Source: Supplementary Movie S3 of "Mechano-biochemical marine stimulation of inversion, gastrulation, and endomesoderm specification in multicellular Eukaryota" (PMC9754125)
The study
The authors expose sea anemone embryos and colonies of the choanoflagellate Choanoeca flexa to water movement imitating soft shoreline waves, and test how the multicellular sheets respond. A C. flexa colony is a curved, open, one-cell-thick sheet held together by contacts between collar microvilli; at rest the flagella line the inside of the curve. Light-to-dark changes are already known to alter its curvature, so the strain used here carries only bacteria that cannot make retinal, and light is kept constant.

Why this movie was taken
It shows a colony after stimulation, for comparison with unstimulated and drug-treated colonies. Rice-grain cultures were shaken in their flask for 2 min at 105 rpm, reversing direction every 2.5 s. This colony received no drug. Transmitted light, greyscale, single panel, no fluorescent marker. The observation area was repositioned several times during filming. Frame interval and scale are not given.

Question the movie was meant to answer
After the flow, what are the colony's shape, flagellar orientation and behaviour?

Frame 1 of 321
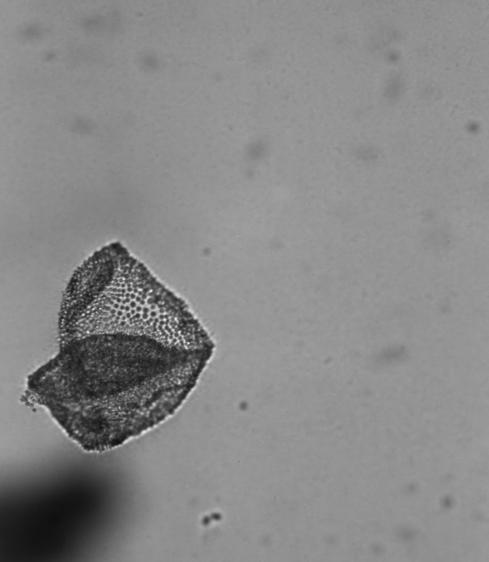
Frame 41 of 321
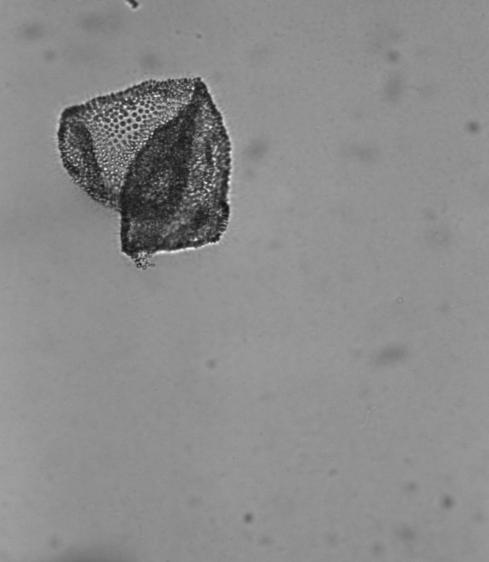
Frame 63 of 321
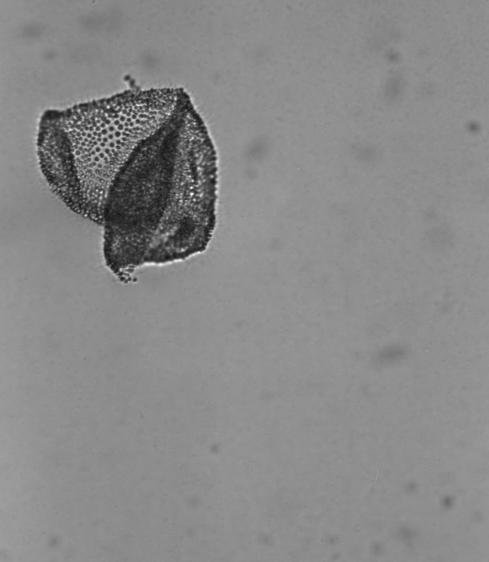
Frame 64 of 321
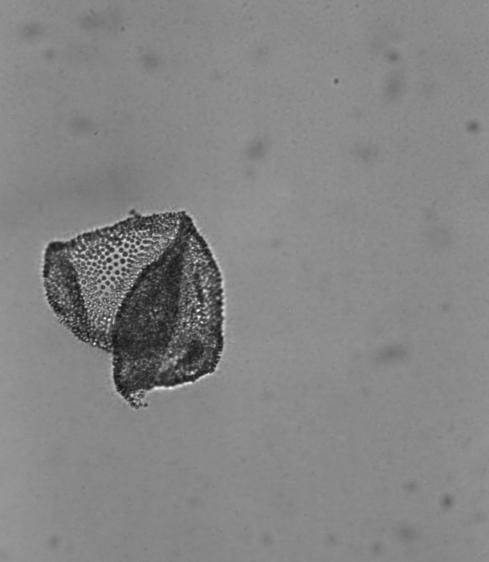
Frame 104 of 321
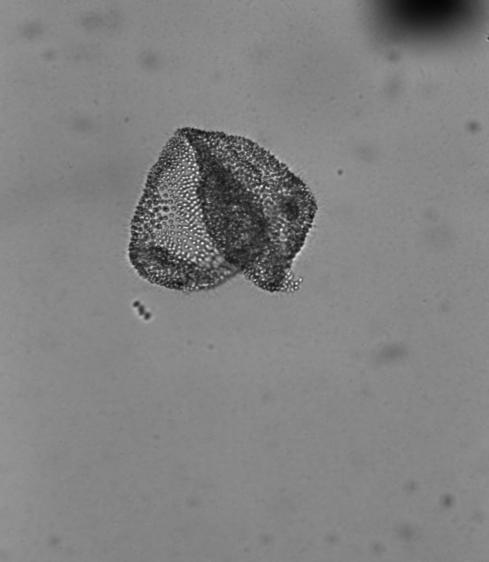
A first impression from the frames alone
Heading stays broadly constant while the body axis swings through more than 90°. Frames: after allowing for stage moves, every travelling stretch (1-63, 64-104, 104-147, 165-217, 224-252, 255-302, 305-321) goes roughly the same way, and the operator keeps moving the view back in the opposite sense. The apex points sideways at frame 1, roughly along the path by 92-147, and to the other side by 211-255. A colony pushed by flagella fixed in a rigid lopsided sheet should change heading as its body turns. Inference: an external bias may set the direction, such as slow residual or thermal flow above the substrate, a taxis, or a thrust axis different from the apex-tuft axis. The stationary particles may be stuck to the glass, so they cannot fully exclude flow. This limits how firmly the movie shows self-propulsion, or it may point to directed swimming.

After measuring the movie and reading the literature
The "swimming" colony may mostly be drifting
In one movie, a choanoflagellate colony presented as swimming keeps roughly the same course while its body turns, and most other loose objects in view go the same way, so much of its travel may be a slow water current, although no test with inert particles was possible.

What could not be tested comes first: these files contain no tracers known to be inert, no immotile colony, no measured heights and no rotated gradient. A current is therefore inferred, for one colony in one movie.

Choanoeca flexa colonies are sheets whose outward flagella can push them through water. This movie is offered as a free, swimming, inverted colony. If flagella fixed in a lopsided sheet drive the travel, the course should turn when the sheet turns. The first reader saw that it did not, and suspected a current, a taxis or an unexpected thrust axis.

The observation holds in part. After repairing swapped frames, all seven stretches between stage moves head between 65 and 128 degrees, while the sheet turns from 0 to 145 degrees with two reversals. But most of the movie is spent at body angles of 70-145, so body-relative heading is nearly as concentrated as lab heading, and in the first stretch the course follows the body. Constant drift fits better than body-fixed thrust, and adding thrust helps a little.

The other objects give the best evidence. Particles that move only with the stage are stuck. Among loose ones, 5 of 5 defocused tracks, from four or five objects, share a direction close to the colony's, and 13 of 17 sharp small tracks lie within 60 degrees of it. One large blur passes about 210 pixels away at three times the colony's speed, so the colony is unlikely to be pushing it. A clump stays in view with the colony for about a hundred frames.

Against this, four sharp tracks go sideways or backwards, as swimming cells might. Clump and colony speeds do not vary together. Reversing rotation is not explained by steady flow. A speed rise with height is only suggested, from blur, and some sharp specks are fast. The one other free colony, in movie 4, wanders without a steady course, and particle drift could not be judged there.

I put a current as the main cause at 70%, shared taxis at 13%, and body-fixed thrust at 12%. Some active turning and thrust probably add to the current.

The paper's C. flexa figure, the scheme and the text passages read show no track, speed or flow control; the supplement's page images were not viewed. The nearest paper opened, on S. rosetta colonies (PMC7616083), supplies the expectation that path and body turn together. What remains is a caution: travel in this movie alone is weak evidence of self-propulsion. It does not show that inverted colonies cannot swim.

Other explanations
1. Body-fixed flagellar thrust as the main cause: about 12%. For: frames 8-59 turn together with the body; the thrust term lowers unexplained share from 0.335 to 0.295. Against: alone it fits worse than drift (0.439 v 0.335), and does not account for the loose objects. As a minor addition it is likely.
2. Shared taxis of colony, clumps and cells: about 13%. For: none of the loose objects is known to be inert; colonies of a related species climb oxygen gradients (PMC5122458). Against: needs 4 or 5 defocused objects and most small ones to steer alike. The bacterial strain removes only retinal-dependent light sensing. Not tested.
3. Colony's own flow dragging neighbours: about 3%. It may affect nearby specks and the clump, but not the distant faster blur.
4. Stage or camera drift: below 2%. Stuck objects stay fixed within stretches.
5. Frame-order artefact: the swaps are real but local and hardly change stretch headings.

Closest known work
Nearest opened: PMC7616083, passages read. S. rosetta colonies swim in stochastic helices because off-centre beating turns the body and its thrust together. Same: the expectation tested here. Differs: another species, and here the course is largely kept in the lab frame.
PMC7616088, passages read: model of C. flexa sheets swimming, flag-out faster than flag-in. Same: motion of flag-out C. flexa. Differs: no heading-versus-body measure or ambient flow in the passages read.
PMC5122458, passages read: S. rosetta colonies drift up an oxygen gradient. Same: lab-fixed bias. Differs: controlled gradient, taxis.
PMC5204149, seen in search only: passive drift versus active swimming as a general problem.
Brunet et al. 2019, cited by the source, did not come up in search and was not opened.
Left as new: only the caution that travel in this one movie is weak evidence of self-propulsion; no new biology.

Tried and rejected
Whole-field correlation for stage position: followed moving objects. Shared speed changes of clump and colony: looked for, not found, which counts against a uniform pulsing flow. Lab-fixed versus body-fixed heading by concentration: not decisive, 0.87 v 0.82. Stationary disc across the 251-258 stage move: no detections. Loose-particle drift in other movies: too few tracks.

